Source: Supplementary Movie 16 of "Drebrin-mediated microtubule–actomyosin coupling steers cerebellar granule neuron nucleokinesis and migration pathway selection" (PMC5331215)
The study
The authors culture cerebellar granule neurons purified from postnatal day 7 mice, film them as they migrate, and test how the actin–microtubule linking protein drebrin and the ubiquitin ligase Siah2 affect movement of the nucleus and centrosome.

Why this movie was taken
It is the control of a set of three. The neurons express LacZ, a control protein; the companion movies show neurons expressing Siah2, or Siah2 plus a drebrin mutated in its Siah recognition sites (drebrin NxN). Centrin2-Venus (green) labels the cytoplasm and the centrosome; H2B-mCherry (red) labels the nucleus. Single panel, two colours merged. Cultures were filmed on a spinning disk confocal microscope; the methods give z-stacks 10 µm thick with 13 sections, but how this movie was projected is not stated. The printed clock (hours:min:sec) runs from 00:00:00 to 01:29:56 over 46 frames, so about 2 min apart. Scale bar 10 µm. More than one labelled cell may be in view.

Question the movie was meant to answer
How do the nucleus and the centrosome of a control neuron move over time, relative to each other and in what direction?

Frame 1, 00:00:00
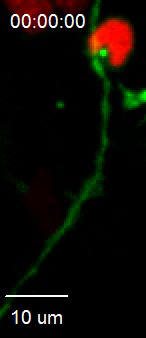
This cultured cerebellar granule neuron has its centrosome set to one side of the nucleus, but its direction of travel is not yet evident. H2B-mCherry marks a nucleus about 7 µm across that nearly fills the soma. Centrin2-Venus outlines the scant cytoplasm only faintly and concentrates in the bright spot of the centrosome. A thin, bright fibre runs alongside the soma and continues more than 40 µm beyond it. Because the fibre passes the soma without a break and is several times brighter than this cell's cytoplasm, it is probably another neuron's process lying against the cell; a leading process of its own cannot be excluded.

In migrating granule neurons, other work shows a two-stroke cycle: the centrosome advances into the leading process, then the nucleus follows (PMC4289176). Actomyosin in the proximal leading process and microtubules with their motors supply the forces (PMC7490296). Drebrin, which links actin to microtubules, and Siah2, a ubiquitin ligase, are the study's candidate regulators; this LacZ cell gives the baseline.

At this moment the centrosome sits in a notch in the nucleus, so the two are closely coupled and no forward gap has opened. The notch could reflect the centrosome and its microtubules pressing on the nucleus, or simply nuclear shape. About 20 µm along, the fibre widens and bears short side protrusions, probably actin-rich. Dimmer nuclei nearby belong to other cells.

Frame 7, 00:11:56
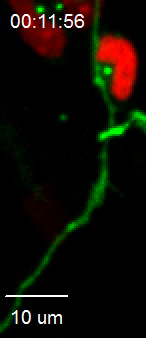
The nucleus of this control neuron is reshaping and starting to move along the neighbouring fibre, while the centrosome stays in its notch instead of running ahead. The H2B-mCherry nucleus lengthens from about 7 to 10 µm and curves into a C as one lobe slides along the fibre's side. After a dip at 2 min, that lobe's lead over the centrosome grows from about 2 to nearly 5 µm. This shows nuclear deformation without a centrosome-first step so far.

Both organelles shift the same way, the centrosome by nearly 3 µm. However, an isolated Centrin2-Venus spot and a dim neighbouring nucleus also shift about 2 µm, so much of this is probably field or substrate drift; the lobe's advance of about 5 µm exceeds it. Actomyosin or microtubule motors could be pulling the lobe forward, but neither is labelled.

The fibre forms and loses short protrusions and swellings. A brighter motile tip from another cell retracts, spreads, then crosses it by about 10 min; physical contact is uncertain.

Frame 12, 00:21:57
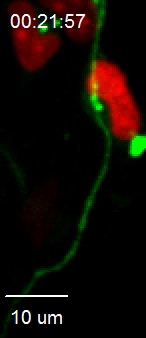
The control neuron's nucleus now translocates along the fibre in an inchworm-like way: it stretches, then its rear catches up. The H2B-mCherry nucleus uncurls from a C into a rod, lengthening from about 10 to nearly 14 µm while its rear stays nearly still until about 18 min. The rear then advances about 4 µm by 22 min and the nucleus shortens slightly.

The centrosome moves about 6 µm the same way, keeping beside the nucleus and about 5 µm behind its front. This supports coupled movement with the nucleus leading. How much of it is drift is uncertain: the dim neighbouring nucleus stays in place, as does this nucleus's own rear at first, but the isolated Centrin2-Venus spot moves about 3 µm while fading. A bright swelling on the fibre overlaps the centrosome and then separates again, making the centrosome's exact position uncertain. Pull from actomyosin in the leading process, or from dynein acting through microtubules, could stretch the nucleus and draw its rear along; elastic recoil may help. In granule neurons, other work finds no actin build-up or pushing force behind the nucleus (PMC7490296).

The fibre becomes slimmer and smoother. The other cell's tip withdraws from it, then lies against the nuclear front, though contact is unproven.

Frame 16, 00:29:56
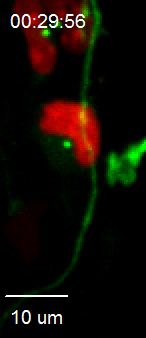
The nucleus and centrosome of this control neuron keep advancing together, and they also swing sideways across the fibre. Between 22 and 30 min both move 5–6 µm sideways, at least 3 µm more than the dim neighbouring nucleus does. The centrosome therefore separates from the fibre, which runs on continuously across the nucleus and carries its own swelling. This supports the fibre being a neighbour's process rather than this cell's leading process.

A fast forward step comes in the last two minutes: the nuclear rear moves nearly 4 µm, the front just over 2 µm and the centrosome about 3 µm. The dim nucleus shifts less than 1 µm, but a speck beside the fibre moves nearly 2 µm, so part of this step may be drift. The rear's catch-up fits a nucleus drawn along from ahead and recoiling.

The nucleus bends from a rod into a boomerang, with the centrosome about 1 µm off its concave face. The front lobe still leads, but only by about 3 µm, down from nearly 5. Faint Centrin2-Venus cytoplasm now fills the hollow beyond the centrosome, possibly a site of forward pull.

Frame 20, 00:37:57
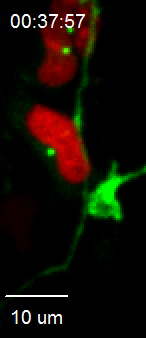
The control neuron's nucleus straightens and advances again, with the centrosome carried beside it rather than in front. Between 30 and 36 min the front lobe advances about 4 µm, the centrosome about 3.5 µm and the rear nearly 3 µm, while the dim neighbouring nucleus stays almost still. The H2B-mCherry boomerang opens into a gently bent rod, and the front's lead over the centrosome returns to about 5 µm. The stretch-and-catch-up cycle is therefore probably starting over, led by the nuclear front. By 38 min both organelles lie farther back, but the neighbour shifts the same way, so any true recoil is small and uncertain.

The nucleus slides past the swelling on the long process and by 38 min lies mostly alongside that process. This supports a separate fibre, perhaps serving as a track. The other cell's tip, probably a growth cone, spreads and moves onto the fibre just ahead. A neuron behind also advances its nucleus and centrosome.

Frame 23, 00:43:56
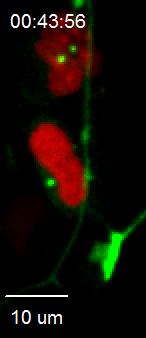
The control neuron's centrosome now advances along the nucleus and catches up with its front, as nucleus and centrosome both move toward the same end. Until about 40 min the nucleus mainly holds position while its front edges ahead, stretching the front's lead over the centrosome to about 6 µm. The centrosome then moves about 5.5 µm in 4 min, while nuclear front and rear each gain about 3 µm, cutting the lead to under 4 µm. Small shifts of reference features suggest drift of up to about 1.5 µm, but drift cannot explain the centrosome's relative gain. Centrosome and nucleus thus appear flexibly linked, taking turns, though the centrosome never passes the front. Dynein or actomyosin could pull the centrosome forward through its microtubules; neither is labelled.

The other cell's growth cone leaves the fibre and narrows, with a faint strand, possibly a retraction fibre, trailing toward it. The nucleus speeds up as this happens, so visible contact with the growth cone is not needed for advance.

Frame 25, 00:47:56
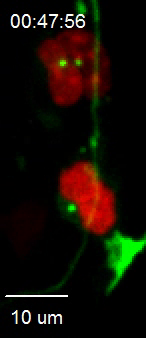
The control neuron is in the catch-up phase of its cycle: the whole nucleus translocates quickly and its rear closes the distance. The rear moves about 8 µm in 4 min, the front about 6 µm and the centrosome about 5 µm, spread fairly evenly over both 2-min steps. Drift accounts for at most about 2 µm. The nuclear rear also passes a small Centrin2-Venus spot that stays nearly fixed beside the fibre. The nucleus shortens from about 14 to 12 µm. In granule neurons, other work points to pull from actomyosin and dynein ahead of the nucleus, not squeezing from behind (PMC7490296), so a pull from ahead with recoil of the stretched nucleus is the likelier cause; neither force is labelled.

The centrosome travels in the side notch, still about 4 µm behind the front, so its earlier catch-up did not become a lead.

The nucleus now overlaps the fibre, and its front lies beyond it as the fibre curves away, weakening the idea that the fibre is a strict track. The other cell's growth cone spreads back to the fibre, then draws off slightly; the nuclear front ends close beside it. Guidance or adhesion there is possible but unproven.

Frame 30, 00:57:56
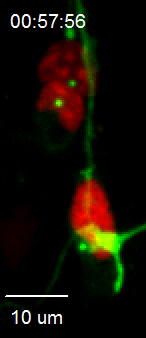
The control neuron's centrosome is again catching up with the nuclear front, while the nuclear rear stays behind. Until about 56 min the centrosome advances nearly 5 µm, the front about 2.5 µm and the rear less than 1 µm, with the dim neighbouring nucleus almost still. The front's lead thus falls from about 4 to 2 µm, its smallest in some time, and the nucleus stretches from about 11.5 to 13 µm with a tapered front. In the last 2 min everything shifts 1–2 µm, mostly drift.

Faint Centrin2-Venus cytoplasm extends beyond the nuclear front, so forward pull on the centrosome could arise there, through dynein or actomyosin. One trailing neuron's centrosome also gains on its nuclear front, suggesting that this alternation is not unique to one cell.

The other cell's growth cone spreads across the nuclear front, then narrows into a thin side arm. The nucleus keeps extending past it, so the overlap does not stop advance, though the projection cannot prove contact.

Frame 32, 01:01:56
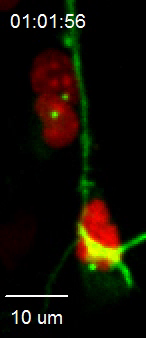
The control neuron now runs a sequence closer to the two-stroke cycle: the centrosome steps first and the nuclear rear follows. The centrosome advances almost 3 µm by about 60 min, drawing level with the nuclear front, then almost pauses while the rear gains about 2 µm. The nucleus shortens from about 13 to 11.5 µm. Neighbouring cells and the fibre shift about 1–2 µm the same way, so net advance is small, but the centrosome's relative gain and the shortening are real. The centrosome still does not clearly lead. Faint Centrin2-Venus cytoplasm broadens ahead, probably this cell's own leading process and the site where forward pull is anchored; a pull from there on the nucleus, or elastic recoil, could bring up the rear. Neither force is visible.

The other cell's growth cone gathers into a compact triangle just off the nucleus, leaving a strand across it, then spreads as an oblique band over the full nuclear width. The nucleus looks grooved there, but bright overlap could mimic indentation.

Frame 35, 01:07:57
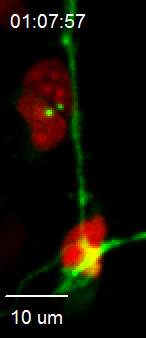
The control neuron finishes its catch-up: the nuclear rear closes about 2.5 µm while the front gains only about 1 µm, mostly by 66 min. The H2B-mCherry nucleus shortens from about 11.5 to 10 µm and becomes compact and lobed, consistent with relaxation of a stretched nucleus or a pull on its rear transmitted from ahead. The centrosome advances about 1.5 µm by 66 min, staying level with the leading edge in the faint cytoplasm; coupling stays tight, without a clear lead. Neighbours shift sideways by a similar amount, so the leftover sideways motion is mostly drift.

The swelling on the fibre follows the nuclear rear by nearly 3 µm, while a swelling farther back barely moves, so this cell may drag on the fibre or be connected to it.

The other cell's growth cone withdraws its side arm, then by 68 min spreads obliquely across the nuclear front, obscuring the centrosome; any stalling is unproven. Behind, one trailing nucleus and its centrosome advance together by about 1.5 µm.

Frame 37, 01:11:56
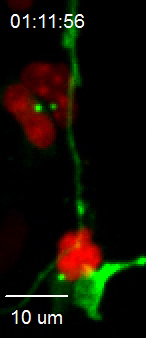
The control neuron's nucleus rounds up behind a nearly stalled front. Its rear closes another 2 µm or so, mostly after 70 min, while the front gains about 0.5 µm, so the H2B-mCherry nucleus shortens from about 10 to 9 µm. Small marks behind move forward only about 1 µm or less, so the rear's advance exceeds drift. Elastic recoil of the nucleus, or a pull on its rear from ahead, would fit.

The centrosome, now distinct again, gains only about 0.5 µm forward but slides 2 µm sideways, beyond the nucleus's roughly 1 µm sideways shift. It sits at one corner of the leading edge beside faint cytoplasm, so it has repositioned around the nucleus without a clear forward step.

The other cell's growth cone moves off the nucleus, spreads just ahead, then thickens along one edge. The nucleus remains lobed, so overlap alone did not create its shape.

The fibre's swelling again keeps pace with the nuclear rear, strengthening the case for a mechanical link. Behind, two neurons' nuclei slide apart sideways, and each centrosome stays beside its own nucleus.

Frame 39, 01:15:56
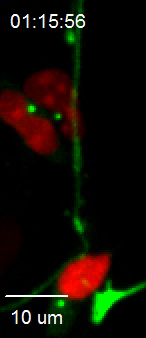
The control neuron now comes closest to the two-stroke pattern: the centrosome advances first, then the nuclear rear follows. The centrosome moves about 2.4 µm in the first 2 min, against about 1.5 µm for the nuclear front and rear; the rear then gains about 2.5 µm. Reference features shift 1–2 µm the same way, mostly late, so part of this is drift. The centrosome's relative gain is not drift: it goes from slightly behind the front to about 0.5 µm ahead, its first visible, though small, lead. Faint Centrin2-Venus cytoplasm ahead is probably the leading process, where dynein or actomyosin could pull.

The fibre initially lies along a groove between nuclear lobes; as the nucleus slides past it, the H2B-mCherry nucleus becomes a smooth, oblique spindle. The fibre may therefore have indented or snagged it. The fibre's swelling lags the rear and moves little beyond drift, weakening the proposed mechanical link.

The other cell's growth cone retracts from the nuclear front into a compact triangle.

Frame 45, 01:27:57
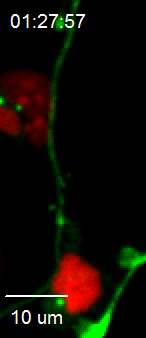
The control neuron loses the centrosome's brief lead, and its nucleus goes in front again. The nuclear front gains about 2 µm overall, mostly after 1:20, while the rear ends where it began and the centrosome makes no net forward progress. The centrosome therefore goes from about 0.5 µm ahead of the front to nearly 2 µm behind it. It also shifts inward toward the nuclear midline, beyond the sideways drift.

From about 1:20, the H2B-mCherry nucleus turns from an oblique spindle into an angular body, with a lobe pushing past the centrosome and a notch around it. The centrosome, or the microtubules it anchors, may hold that part of the nucleus while the lobe advances. Faint Centrin2-Venus cytoplasm becomes clearer behind the nucleus, so cytoplasm may be redistributing rearward.

The other cell's growth cone touches or overlaps the nuclear front at about 1:22, then spreads and extends ahead; the lobe continues afterward, so sustained overlap is unnecessary.

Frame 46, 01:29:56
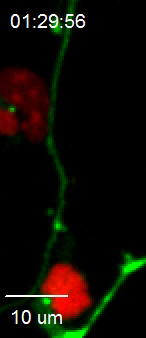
The control neuron ends the movie in another small nuclear catch-up, with its centrosome still behind the front. The nuclear rear gains about 1.5 µm, the front only about 0.6 µm and the centrosome none, so the H2B-mCherry nucleus shortens from nearly 10 to 9 µm and its front's lead grows to almost 3 µm. Spots beside the fibre shift about 0.8 µm the same way, so only the shortening and the centrosome's lag are secure. Elastic recoil, or a pull from ahead reaching the rear, could compact the nucleus.

Nucleus and centrosome swing sideways together by about 2 µm, taking the adjoining fibre with them while the fibre kinks the other way farther back. This local bending favours adhesion or mechanical coupling over uniform drift. The other cell's growth cone sweeps just ahead, overlapping the leading cytoplasm, and could contribute to the pull.

Across the movie, this control's nucleus and centrosome advance in linked, alternating steps. The nuclear front leads for about the first 58 min, the centrosome then stays level with it for some 20 min, slightly ahead near 1:16, and finally drops behind again.

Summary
In migrating granule neurons, other work shows dynein and microtubules coupling the centrosome to the nucleus, while actomyosin in the proximal leading process helps pull both; pushing from behind has not been found in this cell type (PMC7490296). Here only Centrin2-Venus and H2B-mCherry are visible, so forces are inferred. The control neuron's nucleus and centrosome moved about 40 µm across the field in one direction in 90 min, but the drift within this is uncertain. A dim neighbouring nucleus shifted about 6 µm by 1:12, whereas a speck beside the fibre moved nearly 20 µm between 0:24 and 1:30, perhaps carried with the fibre. The nucleus moved like an inchworm: its front stretched from 12 min, its rear caught up by 22 min, and fast steps followed near 30 and 44–48 min, with a sideways swing at 22–30 min. The centrosome had its own bursts, gaining on the nuclear front at 40–44 and 50–56 min, drawing level at 1:00 and slightly passing it near 1:16. Net advance slowed after about 58 min, and the nucleus shortened and became lobed by 1:12. By 1:30 the centrosome again lay behind the front. Pulling from ahead and elastic recoil could both contribute.

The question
The movie answers partly. Direction is clear: comparing 0:00, 0:30, 0:58, 1:12 and 1:30, both organelles move toward the same end without sustained reversal. Their coupling is also clear: the centrosome stays within a few micrometres of the nucleus while their steps alternate. The nuclear front lies ahead of the centrosome for about the first 58 min, by about 2 µm at 0:00, about 3 µm at 0:30 and up to 6 µm at 0:40. From 1:00 to about 1:20 the centrosome is level with the front, leading by under 1 µm near 1:16, and it is nearly 3 µm behind at 1:30. A strict centrosome-first cycle is therefore not evident in this cell. Another control of the same study (luciferase shRNA) shows one clearly: its centrosome repeatedly moves 4–5 µm ahead of the nucleus before the nucleus closes the gap. So this cell's small lead should not be taken as typical of controls. Drift, two-minute sampling, an unspecified projection and detailed tracking of one cell limit exact speeds and generality.

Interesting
The nucleus repeatedly forms a notch or concavity facing the centrosome (0:00, 0:30, after 1:20). Centrosomal microtubules may indent or restrain it while lobes advance. The association is fairly secure, the cause uncertain. Label microtubules and the nuclear envelope in 3D, then cut microtubules locally or disrupt nuclear linkage.

Another cell's growth cone stays near the nuclear front over much of the route, and its shaft is drawn out long by 1:30. It may adhere to the leading cytoplasm and be towed, help pull, or simply follow. Proximity is clear; contact is unproven. Label the membranes in different colours, then sever the shaft with a laser and watch both cells.

The fibre crosses the nucleus, appears to groove it before 1:16 and bends with it near 1:30. It runs past the soma unbroken, is much brighter than this cell's cytoplasm, and curves away while the cell goes on behind its own faint leading cytoplasm, so it is probably a neighbour's process. Mechanical coupling is plausible; ownership is not proven. Sparse membrane labelling, photoconversion of the soma and cutting the fibre would test this.

